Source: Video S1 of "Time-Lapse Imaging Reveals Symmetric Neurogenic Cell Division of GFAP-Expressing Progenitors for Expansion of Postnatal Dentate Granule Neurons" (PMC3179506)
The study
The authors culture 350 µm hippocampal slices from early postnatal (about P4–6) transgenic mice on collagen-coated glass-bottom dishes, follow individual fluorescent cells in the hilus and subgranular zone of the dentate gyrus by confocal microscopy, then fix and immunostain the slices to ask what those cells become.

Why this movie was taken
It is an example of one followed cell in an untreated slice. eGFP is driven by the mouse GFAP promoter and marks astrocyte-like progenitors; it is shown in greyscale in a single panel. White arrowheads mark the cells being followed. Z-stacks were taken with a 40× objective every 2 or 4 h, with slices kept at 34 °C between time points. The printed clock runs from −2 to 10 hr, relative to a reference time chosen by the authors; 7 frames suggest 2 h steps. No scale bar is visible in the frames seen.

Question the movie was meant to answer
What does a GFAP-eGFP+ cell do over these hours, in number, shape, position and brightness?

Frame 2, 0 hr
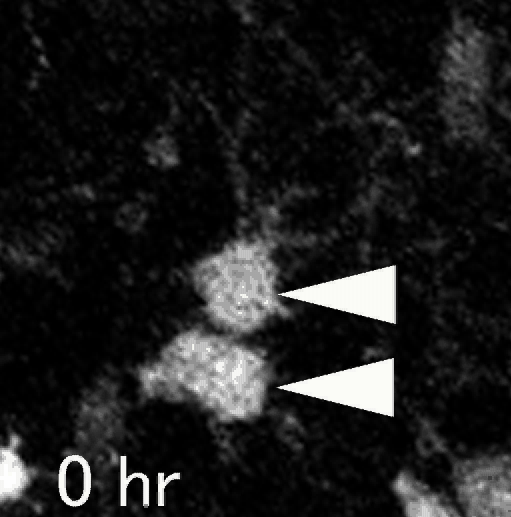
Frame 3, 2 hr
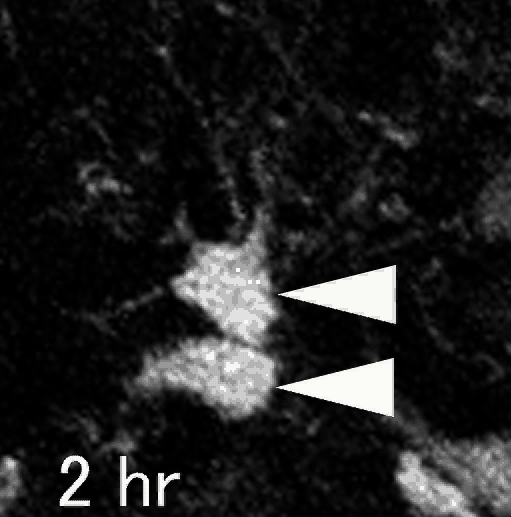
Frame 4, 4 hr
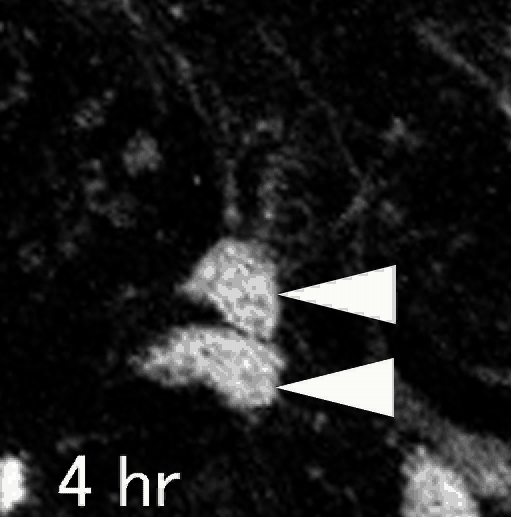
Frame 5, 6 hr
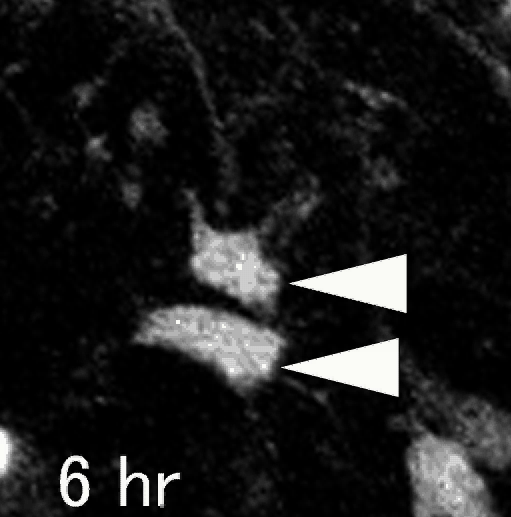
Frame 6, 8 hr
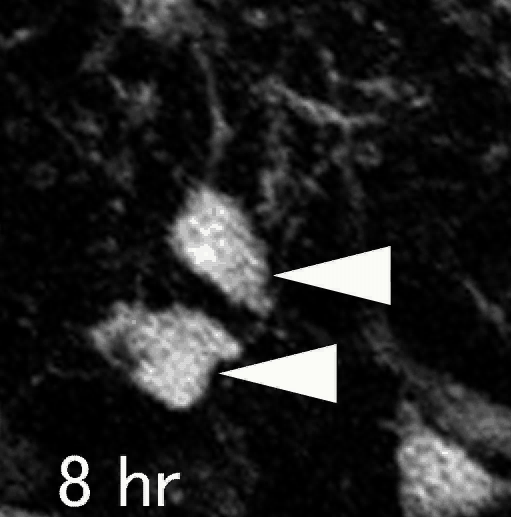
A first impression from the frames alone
Only the process-side daughter lines up with a persistent long fibre and regains a mother-like polarity within 10 h. Seen: a long fibre meets or nearly meets the upper daughter in every view from 0 to 10 hr and gains contrast late. By 10 hr the soma has turned upright and tapers into the fibre without a gap. The lower daughter never has a comparable fibre. Established: radial glia elsewhere can keep a thinned fibre through mitosis, and one daughter inherits it. Inference: one daughter may inherit the mother's process, creating a structural asymmetry long before fate is readable. If both siblings later share a fate, process inheritance would be uncoupled from fate, which would be the more surprising result. Weakness: the fibre was not traceable at −2 hr.

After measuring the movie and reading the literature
One daughter cell ends up with the fibre
In one filmed division of a young mouse brain progenitor, only the upper daughter ends up with a long thin fibre and stands upright by 10 hours, yet the paper's staining gives both daughters the same cell-type markers; whether the fibre came from the mother was not seen.

The key test for inheritance is missing: the fibre was not followed from mother to daughter, and the search for it at -2 h was negative. What follows concerns one division.

A GFAP-eGFP progenitor in a postnatal dentate slice divides between -2 and 0 h. The upper daughter sits beneath a long thin fibre; the lower lies across the field with short fine processes. The first reader saw this correctly. A path from the upper soma is above background in 6 of 6 post-division frames (grey level 34-69 against 5-10) and beats all 25 background starts in 4 of 6. A template drawn at 0 h beats all 24 null windows at 4, 6, 8 and 10 h; at 2 h it failed in the predicted window and succeeded only in a wider search. The upper soma reaches a tilt of 5 degrees at 10 h after 34-56 degrees at 2-8 h; its sibling stays at 69-83 degrees. In the paper's fixed image the soma tapers into the fibre, so ownership at the end is very likely.

Some results cut the other way. At 6 h the junction nearly vanishes (10.6). An angular profile missed the fibre at 8 h. The upper daughter has other processes, including a stout right-hand one at 0-4 h, and the lower daughter has short ones.

Survival of the fibre through mitosis is favoured by its length at the first view after division. But at -2 h 25% of null windows match it, and the mother's tip aligns at least as well with the stout process. That frame is dim and displaced, so absence there means little. I put inheritance at even odds; regrowth and a neighbour's fibre share the rest.

The first reader called a shared fate the more surprising outcome. Fig. S3 and Fig. 2D report both daughters GFAP+ and Hu- at 10 h. These are markers, not final fate, and GFAP+ pairs become fewer with time. No other movie (0 of 3) repeats the pattern clearly. Fig. 4 is a partial likeness, but both its daughters have a radial process by 18 h, and Fig. 5 shows processes on both.

In human basal radial glia, fibre inheritance was scored in 161 asymmetric divisions and did not predict fate; regrowth was also seen. What remains new is one mouse dentate example, visible but not described in the text I read. The natural next step is to score the authors' 79 pairs for fibre ownership in the z-stacks against their stains.

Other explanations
1. Rapid regrowth, or growth along a fibre already there: 0.25. For: not detected at -2 h, contrast and junction strengthen late; Fig. 4 shows a process out of view at 8 h and present again later. Against: long fibre already at 0 h. Untested: imaging every few minutes.
2. A neighbour's fibre, first crossing in projection and later contacted or merely overlapping: 0.25. For: near-gap at 6 h (10.6), other fibres nearby, a bright structure at the fibre's upper end at 8-10 h. Against: it meets the soma in most frames and is continuous in the fixed image, though that is also a 2D view. Untested: z-stack.
3. Focus or plane change: a contributor rather than an alternative. Frame 1 is the dimmest, features shift about 44 px between frames 1 and 2, and stacks were retaken manually every 2 or 4 h. It weakens the absence at -2 h and the late brightening.
4. Noise or compression: rejected for most frames by the null windows; weakest at 2 h (one test failed), 4 h and 6 h.

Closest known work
PMC11098750 (passages opened): human basal radial glia filmed then stained. Same: a daughter inherits the long fibre, a daughter can regrow one, and inheritance does not predict fate (79 asymmetric divisions in organoids, 82 in fetal tissue). Different: human neocortex, asymmetric divisions, process inheritance actually scored. It already reports uncoupling of fibre and fate; it cites mouse work supporting the opposite.
PMC3179506 (source, opened): same cell and images, markers symmetric, fibre visible but not discussed in what I read.
PMC5840617 (keyword passages only): review of dentate radial glia-like cells; no passage on process inheritance came up.
PMC10897295 (search opening only): origin of dentate radial glia-like stem cells.
Left as new: one early postnatal mouse dentate example of unequal long-fibre ownership in a pair with matching markers at 10 h.

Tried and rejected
Tracing the fibre at -2 h: the free path wandered onto an unrelated fibre. A template match looked suggestive because its best offset (21,-32) agreed with measured drift (28,-33), but 25% of same-sized null windows matched it, so it was dropped. Threshold-connected process length leaked into neighbouring structures. Angular peaks were used only as support: the band is partly masked by arrowheads and missed the long fibre at 8 h. Pooling other movies as replicates was rejected because mothers or fibres are not resolved.

